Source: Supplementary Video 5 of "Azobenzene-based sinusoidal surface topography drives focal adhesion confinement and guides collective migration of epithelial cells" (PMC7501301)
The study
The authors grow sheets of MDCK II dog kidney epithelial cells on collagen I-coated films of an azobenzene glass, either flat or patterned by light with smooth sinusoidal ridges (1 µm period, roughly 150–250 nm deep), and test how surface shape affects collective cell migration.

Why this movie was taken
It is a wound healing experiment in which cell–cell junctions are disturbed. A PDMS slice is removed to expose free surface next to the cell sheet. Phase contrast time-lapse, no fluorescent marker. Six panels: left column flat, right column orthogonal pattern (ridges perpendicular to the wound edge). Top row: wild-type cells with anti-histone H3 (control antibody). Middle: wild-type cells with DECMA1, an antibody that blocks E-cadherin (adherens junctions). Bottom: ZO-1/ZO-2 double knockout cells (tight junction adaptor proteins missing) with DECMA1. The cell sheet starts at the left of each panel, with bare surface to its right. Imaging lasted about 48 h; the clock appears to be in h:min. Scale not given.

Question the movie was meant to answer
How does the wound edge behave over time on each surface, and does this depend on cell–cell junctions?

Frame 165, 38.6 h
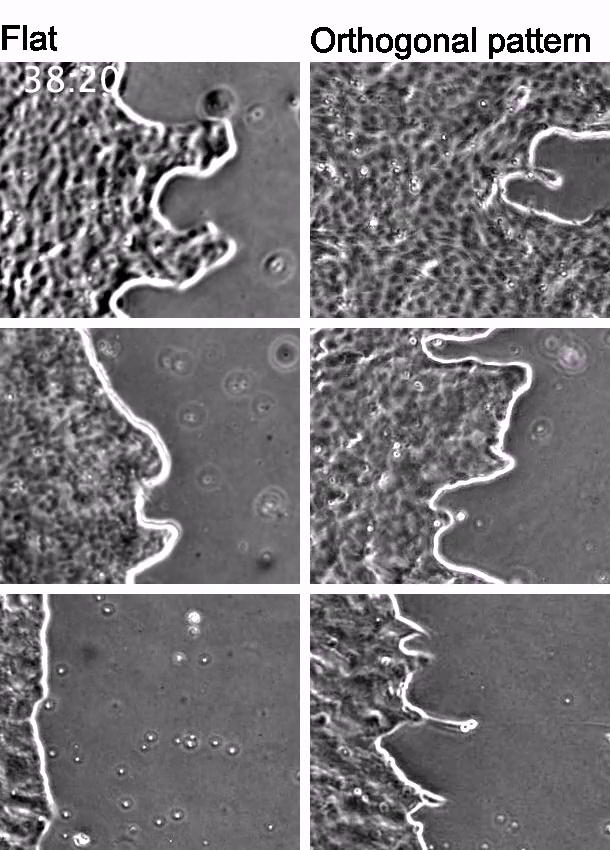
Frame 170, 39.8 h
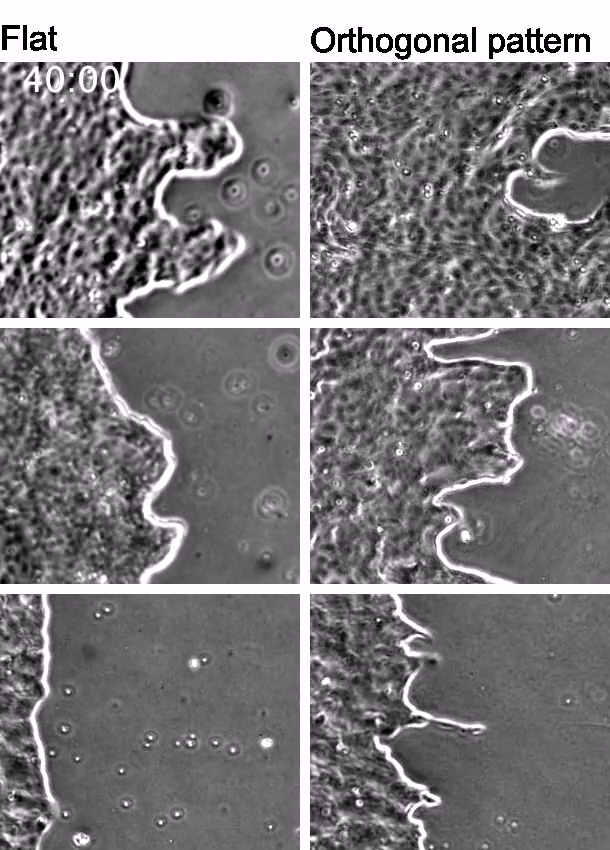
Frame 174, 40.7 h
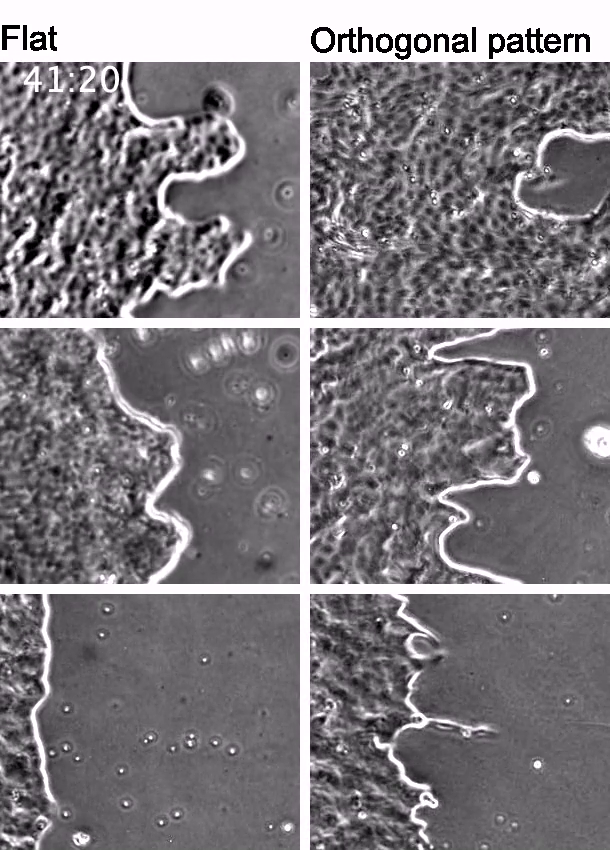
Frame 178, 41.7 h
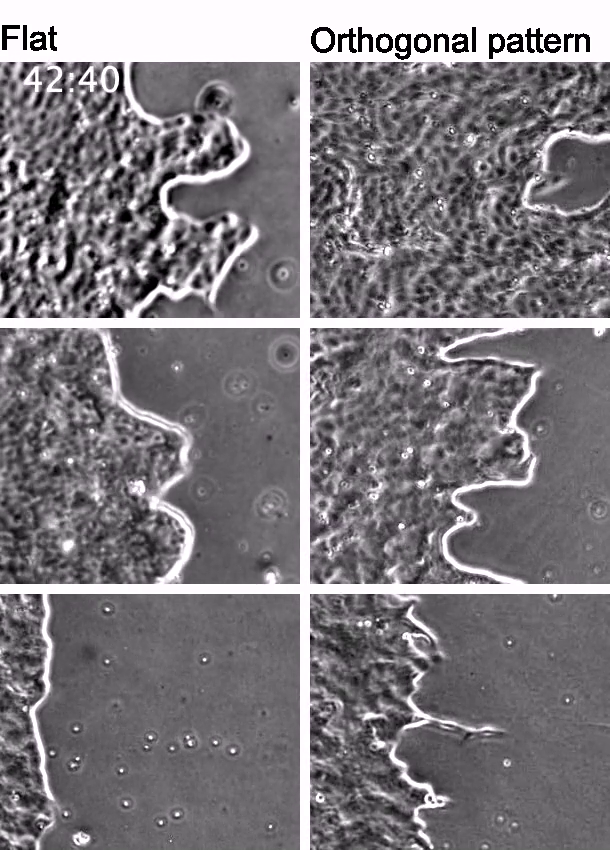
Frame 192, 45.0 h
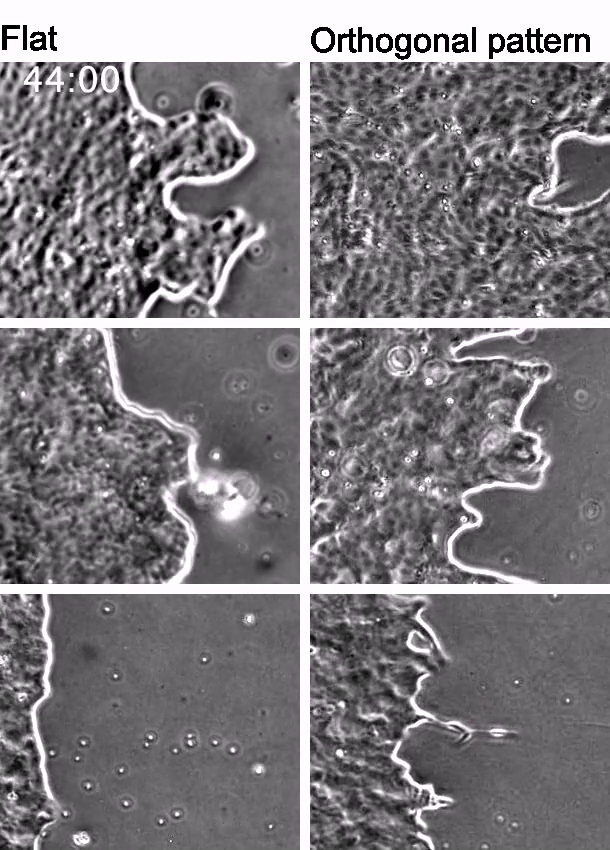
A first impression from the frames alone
A tip cell divides, and its outer daughter later leaves while the inner one stays. Seen: the tip cell rounds at about 37:20, two small bodies replace it by 38:00, they respread along the same line, the outer cell becomes a spindle joined by a thread, and by about 46:20 no link is visible. Established: mitotic cells lose much of their adhesion, and daughters must rebuild a junction with each other. Inference: at a one-cell-wide tip, division places a newly made contact exactly where traction is concentrated, so division could create the breaking point. With the ZO scaffold missing, that new contact may never mature. This is one case, and the first escape showed no division just beforehand.

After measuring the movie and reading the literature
Finger's tip cell divides; one daughter breaks away
In a dog kidney cell sheet with weakened cell-cell bonds, one finger's tip cell divided and about eight hours later its outer daughter pulled free, but only one of the two escapes seen followed a visible tip division, so a link between dividing and leaving is untested.

What could not be tested comes first. Linking division to escape needs the identity of the two cells joined by the last thread, and break rates at new versus old contacts over many tips. This unlabelled movie offers two escapes and two tip divisions, one of them only probable. One of two escapes followed a visible tip division; one of two divisions was followed by an escape. No association can be drawn.

The single event is real. In the panel of ZO-1/ZO-2 knockout cells with E-cadherin blocked, on ridges, a spindle-shaped tip cell with another cell behind it rounded at 37:00-37:40. Two bodies with separate dark centres, about 6 px apart, replaced it at 38:00. Mitosis is inferred, since no nucleus is labelled; both bodies extended again, which argues against death. The outer one became a spindle along the finger's line. The inner one stayed small, then sent a process back to the lower left.

From about 43:00 a thin thread joined the outer cell to the finger. The gap widened from 4 to 16 px by 45:40, with a slight reversal, while the apex stood still. Contrast at the weakest point fell to background by 46:00-46:20, about eight hours after cleavage; a stub persisted. Held frames distort file time but not the burned-in clock.

The cause is open. A follower was present before division, and afterwards it and the inner daughter met at the apex from which the thread ran. The thread might also be a lingering cytokinetic bridge, though it emerged from a broad contact hours later.

Both comparisons lean against a need for division, and both are weak. The first escape showed no splitting in frames 41-70, but that cell is distinct only for its last five hours or so. A lower tip probably divided at 40:40-43:00 and lost no cell in about six hours, less than the eight-hour lag. Rounding alone is not specific: the first escaper matched the mitotic template at 0.90 without an obvious split. Other movies lack this condition.

The authors report the escapes, credit ridge guidance and circle this one; Fig. 7a's stills end at 36 h. Single-cell rupture, tip division and unequal respreading are each described; nine searches did not find the combination.

My reading: an ordinary tip division, then the front daughter crawled away from poorly attached cells. Division setting the break is possible but untested.

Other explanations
1. Division placed the break, at an immature sister contact (about 20%). For: 1 of 2 escapes followed a tip division, the break lies just behind the newly divided outer cell, and the inner daughter turned away. Against: about 8 h elapsed; contact looked broad until about 42:20; follower and inner daughter share the apex; the lower finger's tip showed two to three rounded bodies (frames 172-179, 40:40-43:00) yet lost no cell by 47:20. That counter-case is weak: it may be blebbing, the finger is wider, and about 6 h of observation is shorter than the 8 h lag.
2. The thread is a lasting cytokinetic bridge and the end is late or tension-driven abscission (about 12%). For: thin, follows a division; tension delays abscission in HeLa. Against: the thread emerges from a broad contact about 5 h after cleavage; no midbody is resolved.
3. Rounding was apoptosis or contraction, not mitosis (about 5%). For: the first escaped cell also rounded, matching the mitotic template at 0.90 and 0.82 (frames 81-82), without an obvious split. Against: here two similar bodies appear and both extend afterwards.
4. Artefact (below 2%). The division lies outside the held frames.

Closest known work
Nearest: PMC7501301 (opened, source): the same escape, credited to guidance. Left as new: only that 1 of the 2 escaping cells was a daughter of a tip cell that divided about 8 h before.
PMC12410839 (opened in passages): cells rupturing from strands in microchannels, mostly singly, explained by motile leaders and adhesion. Same: single-cell rupture at a strand front. Differs: cancer cells, channels; the model omits division and says it could alter speed and adhesion.
PMC11348062 (opened in passages): MDA-MB-231 3D strands; M-phase cells enriched at the leader position. Same: tip division. Differs: no link to a detaching daughter in the passages read.
PMC7614879 (opened in passages): MCF10A; respreading into the mother's footprint, more asymmetric with Ras. Same: rounding, same-line and unequal respreading. Differs: no finger, no escape.
PMC9730121 (opened in passages, review): daughters pull on the intercellular bridge; tension delays abscission in HeLa. Bears on the thread rival.
PMC5823655 (abstract opening only): tension-induced abscission in human fibroblasts.
PMC10104879 (abstract opening only): mitotic cells reduce matrix adhesion and strengthen adhesion to neighbours, against the premise that mitosis generally loosens cell contacts.

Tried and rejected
Template matching to count divisions: found the known event at frames 161-163 (0.85, 1.0, 0.95) but mostly floating debris in bare areas (105 hits knockout flat, 170 wild-type DECMA1 flat), plus non-dividing cells: the first escaper elongating (67-70, 0.78-0.79) and rounded (81-82, 0.90, 0.82), and the second escaper late (198-202, 0.79-0.83). No division rate was taken.
First escape: a small bright ring sits on the finger's edge at frames 56-57 with a similar one floating nearby; read as debris, not proven.
WT + DECMA1 orthogonal: one ring at a finger corner at 98-102, no clear two-body division or escape in sampled frames; broader finger, weak control.
Video 4 (WT, ridges): a multi-cell chain stays attached in sampled frames; a lone cell already in the gap moves back towards the sheet.
Video 1: sampled too coarsely to follow sisters. Videos 2 and 3: overview only.

